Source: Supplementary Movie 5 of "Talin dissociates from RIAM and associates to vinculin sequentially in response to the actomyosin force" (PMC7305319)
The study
The authors use purified proteins, with no cells, to test how force from actin and myosin II affects the binding of two partners, RIAM and vinculin, to different domains of the adhesion protein talin. Talin constructs are fixed on glass in disk-shaped micropatterns (5 µm disks designed 30 µm apart); each keeps a C-terminal actin-binding domain through which actomyosin can pull.

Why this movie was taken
It tests the talin construct carrying the R11 domain. Top panel: RIAM without actomyosin (control). Middle panel: RIAM with actomyosin (AM). Bottom panel: actin in the actomyosin condition. RIAM is mCherry-RIAM 1-306 (100 nM); actin is 2.4 µM, 2% Alexa488-labelled; myosin II is 50 nM. Colours are the ImageJ fire scale, showing fluorescence intensity, not different markers; whether the panels share the same display range is not stated. One image every 60 s, clock from 0 to 1200 s. Scale bar 10 µm.

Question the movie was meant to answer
Does actomyosin change the amount of RIAM on R11-coated disks over time, compared with disks without actomyosin?

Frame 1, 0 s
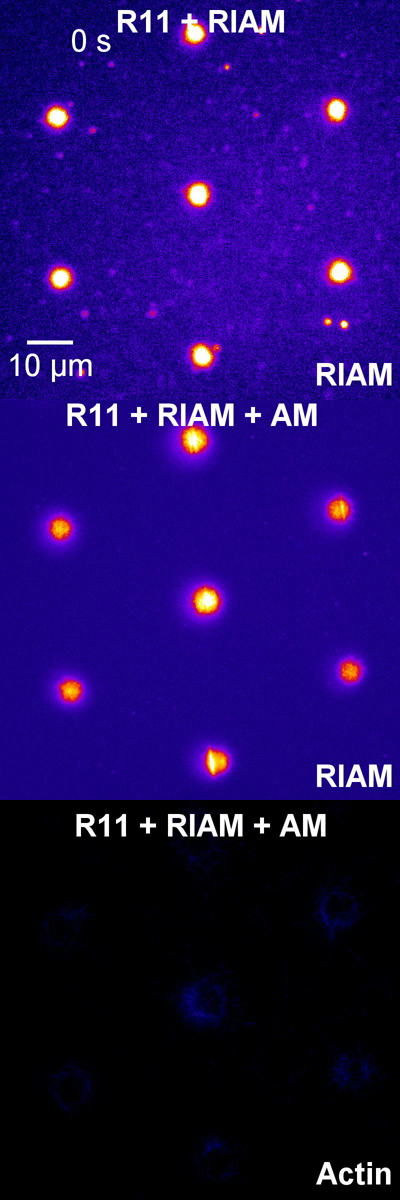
This is a cell-free model of one mechanosensitive step in adhesion. Talin constructs carrying the R11 rod domain are fixed on glass disks, and their C-terminal actin-binding domain serves as a handle for actin filaments that myosin II can slide and tension. From other work, RIAM uses a short N-terminal helix to dock onto folded talin helical bundles, while vinculin binds helices buried inside such bundles until they open. Pulling hard enough to unfold R11 should therefore destroy the RIAM site; the movie tests whether RIAM is lost under actomyosin, and the control reveals losses from bleaching or spontaneous unbinding.

At time zero, RIAM has already loaded onto R11, since all seven disks in both conditions stand well above their surroundings. Control disks look saturated, and shared scaling is not stated, so each condition must be judged against its own start. With actomyosin, RIAM is uneven within and between disks, some carrying bright streaks, perhaps from uneven coating or early filament contact.

Actin is only beginning to assemble or be captured: faint, patchy rings surround several disks, with dim centres and few filaments between. Talin probably holds filaments at the disk margins, but no dense network spans the disks yet. A single frame cannot show whether myosin is pulling.

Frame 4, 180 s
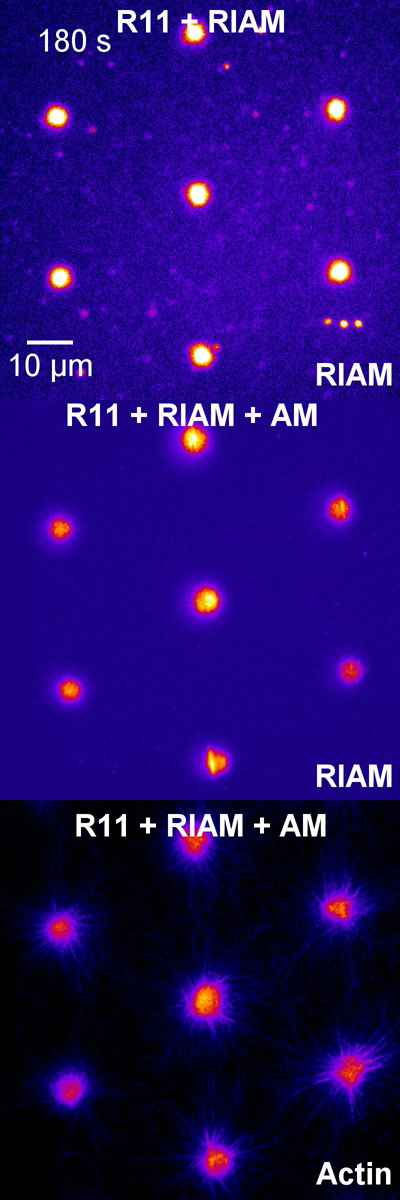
Actin is polymerising and being gathered onto the talin disks, building the machinery that can pull on R11. The faint rings thicken on one side by 60 s, fill in over the disk centres by 120 s, and by 180 s each disk holds a dense actin core with bundles radiating outward, some reaching toward neighbouring disks. Few filaments lie between disks, so talin's actin-binding domain is probably capturing them, while myosin II probably gathers and bundles them. Myosin is unlabelled, so tension is inferred.

R11 is already losing RIAM where actin arrives. Most actomyosin disks keep their starting RIAM until 60 s, then lose roughly 10% per minute, so by 180 s about a fifth is gone. The lower right disk, the most actin-rich at 60 s, is the only one already fading then and has lost nearly a third. Within the upper right disk, the side that actin enters first has lost about 17% of its RIAM by 120 s and the opposite side only about 2%; the central disk shows the same asymmetry. Uniform bleaching would not follow actin like this, and the unsaturated rims of the control disks stay within several percent of their start. Short, radiating filaments are probably unfolding R11 locally, although crowding by actin itself could also displace RIAM.

The bright RIAM streaks stay in place and fade with the rest, so uneven talin coating now seems likelier than early filament contact.

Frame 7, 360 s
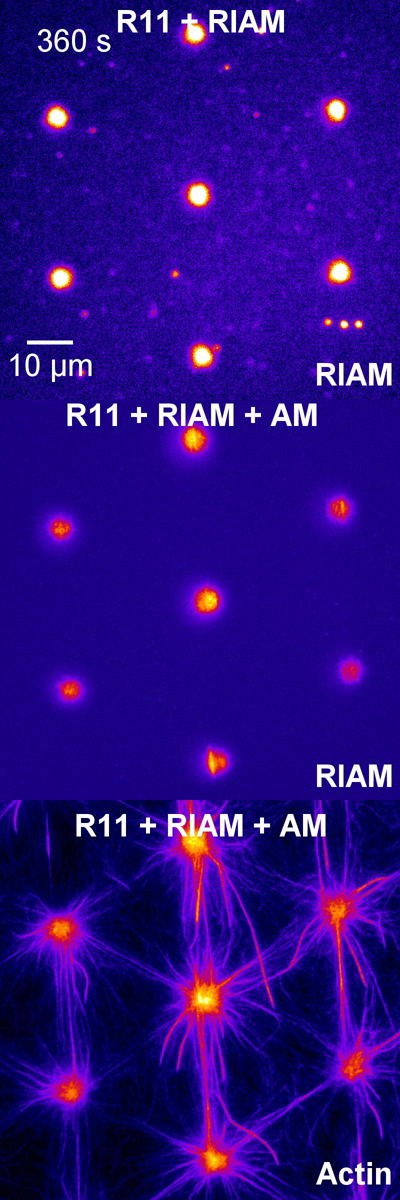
The captured actin has become a network that mechanically links the disks. At 240 s the asters mainly send out longer filaments; by 300 s straight bundles bridge several neighbours, and by 360 s they are thicker and more numerous. Straight cables between two disks are probably under tension, because myosin II sliding antiparallel filaments would pull talin at both ends. The links are not permanent: the strong cable from the central disk to its lower right neighbour at 300 s has largely gone by 360 s, perhaps because it broke, detached or was rearranged by contraction. Other bundles are curved or end freely, so they probably carry less load.

With actomyosin, R11 goes on losing RIAM, and by 360 s about a third is gone on most disks and over 40% on the lower right one, while control disks keep theirs within a few percent. The loss slows from about 10% to about 4% per minute as the cables form, with no sudden drop when they appear. Roughly a quarter of the RIAM had already left by 240 s, before cables bridged the disks, so the short asters probably already pull hard enough to unfold many R11 domains, and the cables add little that is visible.

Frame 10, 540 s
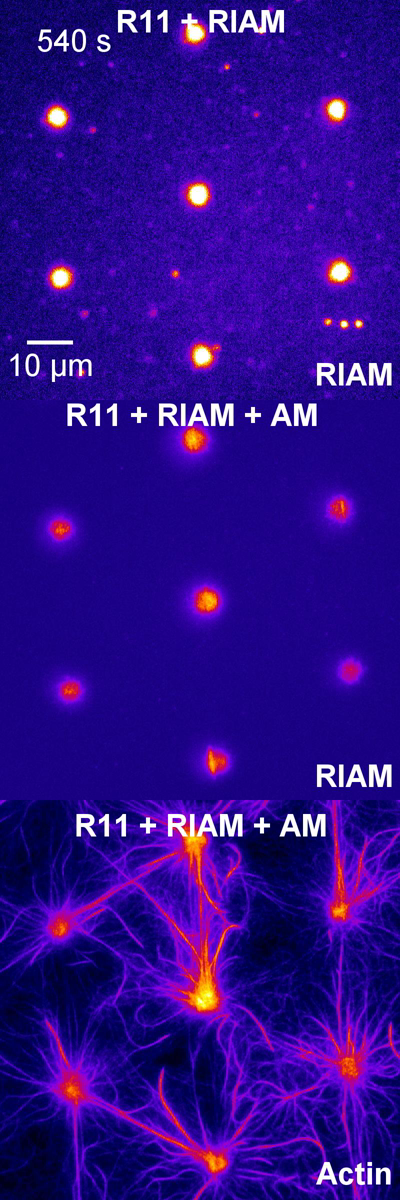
Actomyosin is now repeatedly building, loading and losing the cables between disks, so the pull on R11 probably fluctuates in strength and direction. The cable from the central disk to the bottom one is gone by 420 s, leaving a short stub on the bottom disk, is rebuilt thicker by 480 s, and is lost again by 540 s, when curved, free-ended bundles lie near the gap. Myosin probably contracts these bundles until they rupture or slip off talin, and the curled remnants suggest lost tension. The central aster ends lopsided, its bundles gathered toward the top disk, while new cables join other neighbours.

RIAM loss on the actomyosin disks is slowing, to about 40% of the start by 540 s, without steps as cables form or fail. The central disk, with the densest actin and strong cables, has lost about the same fraction as disks with fewer cables; it looks brighter because it started brighter. Visible cables therefore do not set RIAM loss disk by disk. Perhaps the domains that short filaments can pull open have mostly opened, while other R11 molecules lack a filament or bear too little force, or some refold and rebind RIAM between pulls. The control disks still hold nearly all their RIAM.

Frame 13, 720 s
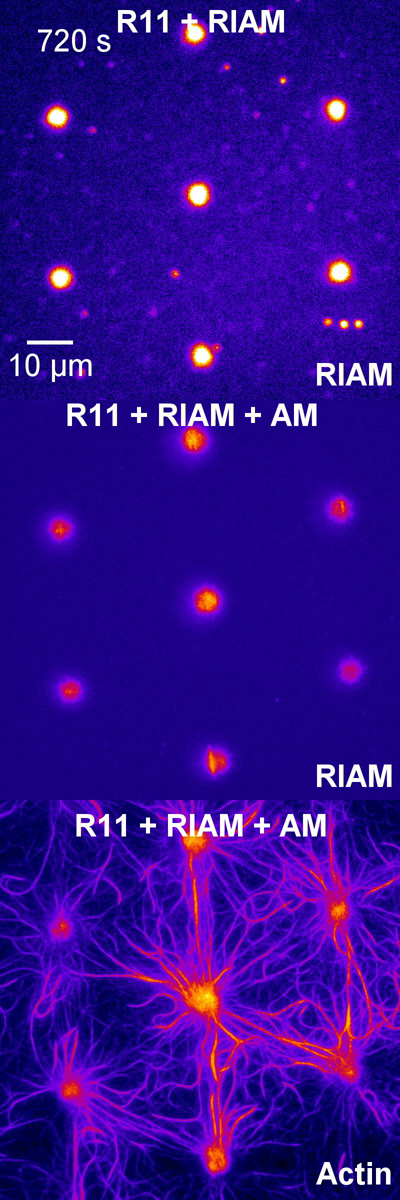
The actomyosin network is switching partners, so each disk is probably pulled in a new direction within a minute or two. By 600 s the upper left disk has lost its cable to the top disk, leaving curved bundles, while a thick cable joins the central and top disks. That cable is reduced to thin strands by 660 s, when strong cables run from the centre to the three lower disks. By 720 s the lower left link is gone, a bright bundle again runs toward the top disk, and the lower right aster is drawn out toward its neighbours. Myosin contraction, breakage and fresh assembly probably drive this together.

RIAM falls by only a few percent more through these reversals, to about 55% of its start. The upper left disk is a useful test: its actin core dims by about a fifth and its cable is lost, yet RIAM does not recover, although it is free in solution. Single talin domains refold rapidly once unloaded (PMC4941051), so the missing recovery suggests that residual short filaments keep most opened R11 stretched, or that refolded R11 rebinds RIAM slowly here.

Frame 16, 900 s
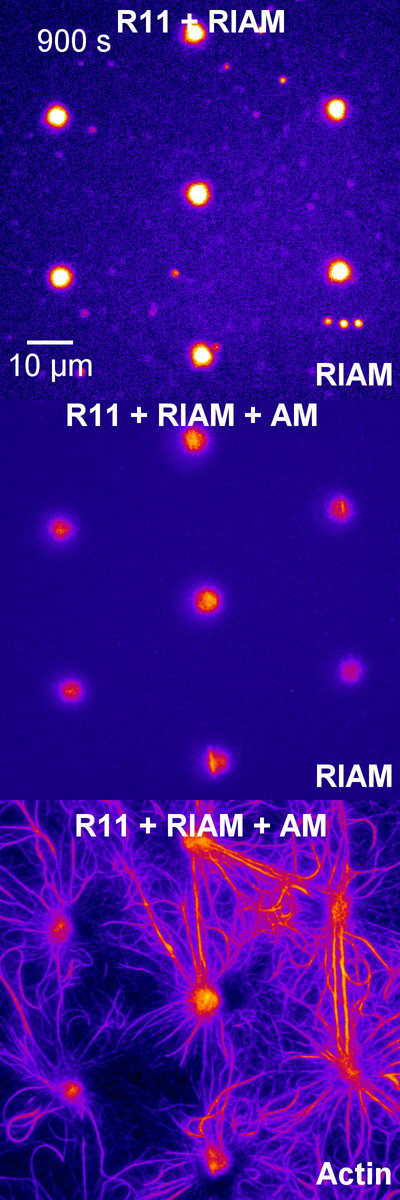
Actomyosin has shifted its strongest connections to the right-hand disks, giving one pair a link that persists while the others still fail. At 780 s the central disk holds a cable to the bottom disk and a thick curved bundle to the upper right one. By 840 s both have parted, leaving bent remnants; contraction probably ruptured them or pulled them off talin. By 900 s a cable to the top disk is rebuilt and thick bundles join the top and upper right disks, while the space left of centre stays poor in actin.

The upper right and lower right disks stay connected throughout, and their straight, parallel bundles thicken from 840 s, probably under sustained tension. Yet RIAM on both disks barely changes, holding near 55% and just under half of its start. Several minutes under a strong cable therefore release little more RIAM, so brief loading alone does not readily explain what is retained. The force-sensitive fraction has probably already left, and the R11 that still holds RIAM may be unattached to actin or remain below its unfolding force.

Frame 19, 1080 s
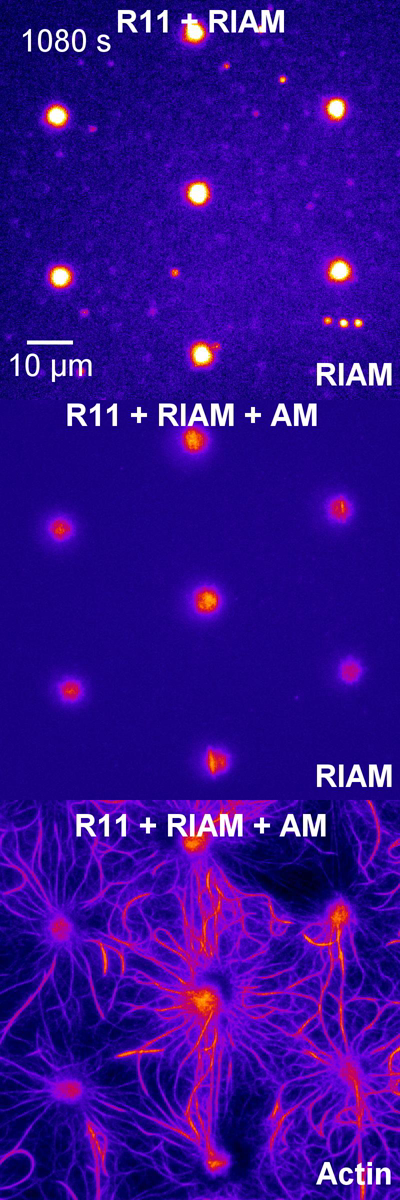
The pair of right-hand disks has now lost its strong link, so even the longest-lasting cables fail and no disk appears to be held under steady load. By 960 s both this cable and the bundles from the top to the upper right disk are gone, leaving branched, bent remnants, while a thick, straight cable has formed between the central and bottom disks. That one thins to weak strands by 1020 s, when loops curl around the upper right disk, as expected of actin bundles that have lost tension. By 1080 s the upper right disk keeps a compact actin core beside a nearly cleared area, probably because contraction pulled filaments away, and a thinner bundle runs down toward its former partner. Fine filaments refill the space left of centre, so assembly or capture continues.

RIAM neither drops nor recovers as the right-hand pair unloads. This argues against a large, rapidly reversible fraction of R11 opening under these cables; most of the RIAM still present probably sits on folded R11.

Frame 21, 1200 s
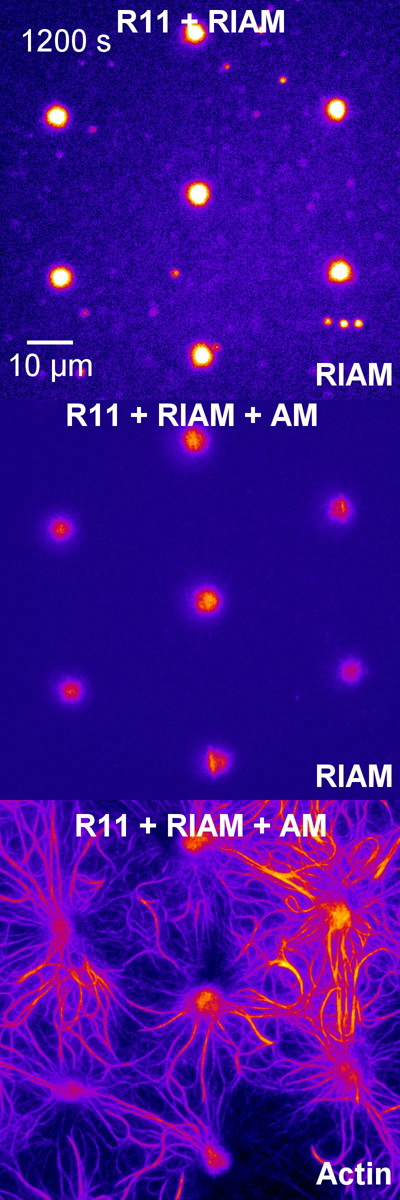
Actomyosin is building its densest links yet on the right-hand side, so the upper right disk, nearly stripped of surrounding filaments at 1080 s, probably now carries the heaviest load. By 1140 s straight cables again join it to the lower right disk, and a mass of looped bundles spans the gap from the central disk. By 1200 s its actin core is the brightest in the field, thick bundles run to the top disk and the lower right cables have multiplied. The centre's links to the bottom and upper right disks have meanwhile failed, leaving bent remnants, and the bottom disk has turned toward the lower left one.

RIAM on the upper right disk does not visibly respond to this reloading. Over 20 minutes, actomyosin disks have lost about half their RIAM, most of it in the first six minutes, while control disks have lost only a few percent even at their unsaturated rims. Actomyosin therefore releases RIAM from R11, and bleaching or spontaneous unbinding is too small to explain it. Force-driven unfolding is the likeliest route, but neither tension nor R11 folding is reported here, and the retained half probably sits on R11 that actin does not open.

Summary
This purified system links three steps of adhesion mechanics: talin's actin-binding domain captures filaments, myosin II probably tensions them, and the pull should unfold R11, removing the folded surface that RIAM binds. At 0 s RIAM is already on every disk, while actin forms only faint rings. By 180 s each disk holds a dense actin core with radiating bundles, and by 300–360 s cables bridge neighbouring disks. Thereafter the network never settles. Cables form, thicken, fail and leave curled remnants, often within one or two frames, so load probably shifts direction and size. The right-hand pair keeps its link longest, from 660 to 900 s, loses it by 960 s and rebuilds it by 1140–1200 s. Under actomyosin, RIAM holds until about 60 s, then falls to about 80% of its start by 180 s, two thirds by 360 s and half by 1200 s. It shows no step and no recovery as individual cables load or fail, so the retained half probably sits on R11 that stays folded. Myosin, tension and unfolding are inferred throughout.

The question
Yes: actomyosin lowers the amount of RIAM on R11 disks. All seven actomyosin disks end at about 45–53% of their starting RIAM: compare 0, 180, 360 and 1200 s. Three start partly saturated, so their loss is if anything underestimated. Control disks lose only a few percent. Their centres are saturated, but their unsaturated rims stay within about 8% of the start and the saturated area hardly shrinks, so a loss of half is not hidden there. Bleaching is also unlikely because within several disks RIAM leaves first where actin first enters, and because, in the study's R7-R8 movie at the same frame interval, unsaturated disks lose almost no RIAM in the first 360 s, while actin is still sparse. The control lacks both actin and myosin, so this movie alone cannot separate force from crowding by actin. The R7-R8 disks gather dense actin yet lose only about 15% of their RIAM by 1200 s, which favours unfolding of the weaker R11; in other work R11 opens near 7 pN (PMC13752342) and R7 near 15 pN (PMC4941051). In the R11 movie that also contains vinculin head, vinculin binds as RIAM leaves, as unfolding predicts. One field per condition is shown, so size and variability need more disks and repeats.

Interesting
RIAM loss tracks the first actin and not the spectacular cables. Half of the total loss is complete by 240 s, before cables bridge disks, and on the upper right disk the actin-rich side loses RIAM a minute or more before the other. Short filaments within each disk probably do most of the unfolding. I am confident of the timing, moderately sure of the cause. Omitting or inhibiting myosin while keeping actin would test it.

RIAM does not return although it is free in solution and, after their peak, actin cores thin by about a quarter to almost half on most disks, while the network between disks thickens. Residual filaments may hold opened R11 stretched, or refolded R11 may rebind slowly. Cables also fail repeatedly while half the RIAM persists; actin may slip off talin before the remaining R11 unfolds, a mechanical fuse, although bundles could rupture internally. Severing actin late in the run, with an R11 unfolding sensor, would separate these.

Bright RIAM streaks, such as the wedge on the bottom disk, keep their shape for 20 minutes, yet fade nearly as much as the RIAM around them. That fits uneven talin density better than stuck RIAM aggregates. Persistence and fading are clear; the explanation is a guess. Fluorescent talin and photobleaching recovery would test it.

